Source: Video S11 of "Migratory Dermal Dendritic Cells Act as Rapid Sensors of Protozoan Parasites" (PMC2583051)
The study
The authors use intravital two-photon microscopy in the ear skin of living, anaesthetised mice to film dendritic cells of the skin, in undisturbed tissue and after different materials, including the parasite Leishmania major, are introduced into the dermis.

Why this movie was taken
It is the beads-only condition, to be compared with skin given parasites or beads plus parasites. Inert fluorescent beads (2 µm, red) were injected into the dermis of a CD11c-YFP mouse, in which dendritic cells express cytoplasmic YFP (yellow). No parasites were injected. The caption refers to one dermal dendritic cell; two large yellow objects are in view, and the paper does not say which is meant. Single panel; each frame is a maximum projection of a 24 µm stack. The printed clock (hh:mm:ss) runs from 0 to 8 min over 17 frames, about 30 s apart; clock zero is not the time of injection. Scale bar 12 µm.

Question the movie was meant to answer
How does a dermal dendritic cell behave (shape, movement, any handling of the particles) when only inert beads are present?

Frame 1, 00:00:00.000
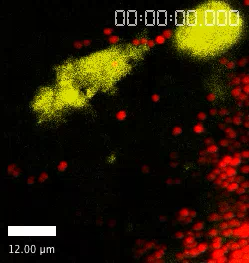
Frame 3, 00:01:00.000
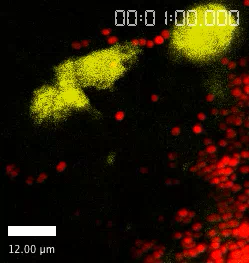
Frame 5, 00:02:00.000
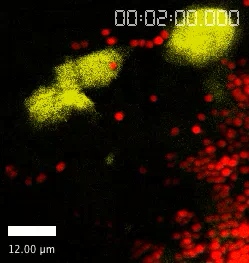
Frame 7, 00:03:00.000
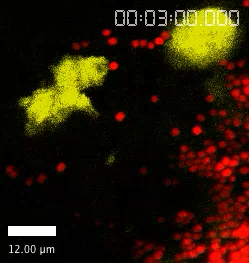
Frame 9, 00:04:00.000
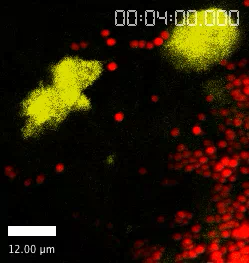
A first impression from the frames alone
A bead group leaves the deposit as a coherent packet, probably moved by an unlabelled cell. Seen: about a dozen mostly dim beads push out of the deposit together by several micrometres over about 6 min, in bursts, while bright beads beside them stay put. Local, coherent, intermittent movement is not expected of free 2 µm beads in matrix, nor of tissue drift, which would move neighbours too. Inference: a YFP-negative phagocyte (neutrophil, monocyte or macrophage) has taken up, or is pushing, several beads. If so, the beads-only control contains a cellular response that the YFP channel cannot show, and beads are being handled by cells other than the YFP-bright one. Which cell type acts is not shown.

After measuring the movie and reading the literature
Bead group moves; unseen cell suspected
In one movie of mouse skin injected only with inert plastic beads, a cell-sized group of roughly 15 beads surges several micrometres out of the bead deposit in bursts and partly recoils while beads beside it stay nearly still, which suggests, without proving, that a cell the experiment could not see is moving them.

What is missing comes first: no membrane, nuclear or second cell label exists in this file, and it is a 24 µm projection, so no test here can show the cell that the first reader proposed. This is one event in one movie.

The movement itself is real. After registration, a wedge of beads pushes left out of the deposit from frame 2. The bead-covered area in a fixed box grows from 15 to 54 µm² by frame 12 while the deposit's brightness stays level. All 8 bead tracks that move more than 2 µm lie in this packet or where it came from; the largest is 5.45 µm. Bead tracks elsewhere stay at or below 1.52 µm, and the bright bead just above the packet moves 0.68 µm. After four minutes 67% of bead spots in the packet region have no spot at their former place, against 20% in the rest of the deposit. The region holds about 15 resolved beads; the group measures about 8 by 9 µm, the size of a leukocyte, and its trailing bead recoils near the end.

Three measurements narrow the claim. Bead directions agree in only 4 of 16 steps and are mixed in 8. The packet is separate from the deposit in only 1 of the last 5 frames, so it does not leave as a free body. Deposit beads next to it shift by up to 1.5 µm, which leaves room for a slipping bead raft.

I still think an unseen cell is the best explanation, at about 75%: bursts, leukocyte size, rounding and recoil, with close neighbours nearly still, are hard to get from diffusion, flow or drift. The packet has no yellow signal above bead bleed-through at frames 8-12, although the same measure detects a dim yellow object nearby, and the paper says that haematopoietic subsets other than its YFP cells are undetectable. Carrying, sticking and pushing cannot be told apart, and cell type is unknown.

It does not repeat in the one other bead movie, which also contains parasites.

Figure 7A prints this field at 1 h 18 to 1 h 26 min without remark. The text and Table 1 count beads only in relation to dendritic cells, and the Discussion concedes that other resident cells were not visualised. The authors' conclusion about dendritic cells stands.

Neutrophils are known to enter ear skin after sterile needle injury, and phagocytes are known to take up particles. What is left as new is one unremarked event in a published control: a useful caution, modest as biology. Raw stacks with a membrane dye or LysM reporter would settle it.

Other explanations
1. Unseen cell crawls through or under the beads and displaces them without holding them: about 25%, counted inside the 75%. Supported by mixed bead directions and by f14-17 rejoining; explains the compact rounded group less well.
2. Fluid flow, pressure release or slipping bead raft: about 12%. For: close to an injection deposit; deposit beads beside the packet shift up to 1.5 µm; low directional order. Against: local, intermittent, partly reversed, and at 78 min or later (Fig 7A).
3. Very dim YFP+ DC, or autofluorescent macrophage: about 7%. For: a faint green speck at the tip in f1-3 (25, 24, 17) is gone as beads arrive; packet green excess is 2.0 at f13, and the gap behind rises to 3-6 at f13-17, though plain background is also 3-4. Against: no excess at f8-12 or f14-17 in the packet.
4. Matrix pulled by the retracting DDC: about 4%. Beads lying between the DDC and the packet move under 0.6 µm.
5. Drift, focus, splice or display artefact: about 2%. Against: registration, constant deposit intensity, static neighbours.

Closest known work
Nearest opened: PMC2583051 (source), which films and prints the event without describing it.
PMC4479041 (opened, passages): neutrophils enter mouse ear skin after a sterile needle scratch, seen at 8 h. Same: a source of cells invisible here. Differs: no bead transport in the passages read, later time.
PMC7660907 (opened, passages): dermis-resident macrophages are on average the main L. major-infected cell at 1 h. Same tissue and similar time; differs: parasites, no injected beads.
PMC3280984 (opened; no match for bead, microsphere or latex): DC capture of infected neutrophils.
PMC8435793 and PMC10136781 (opened): ear-skin phagocyte imaging; both cite PMC7717515 (biofilm-coated microbeads in mouse ear skin), not opened, a possible inert-bead control.
PMC2606057 (recalled): not available.
Particle uptake by phagocytes is established knowledge. Left as new: only that this published DDC bead control contains one such unremarked bead-moving event.

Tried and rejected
- Drift, gain, splice: rejected.
- Fixed-patch tracking of the packet from f2 locked onto the static core; from f6 it gave jumps with correlation down to 0.40. Not used as evidence. Static patches stepped at most 2.24 px.
- Continuous coherent motion: not supported (order below 0.5 in 8 of 16 steps).
- Complete detachment: not supported (1 of last 5 frames).
- Hidden YFP in the packet: none above bleed-through at f8-12; early excess comes from the speck at the tip.
- Pick-up of two dim beads at (155,174) and (165,174): cannot be judged in projection.
- Repeat in S10: no travelling group. Its upper-right clump gave 0.33 missing spots after 8 frames, above S11's static regions; spots there are few (7.6) and overlap, and the aligned frames show no group leaving.

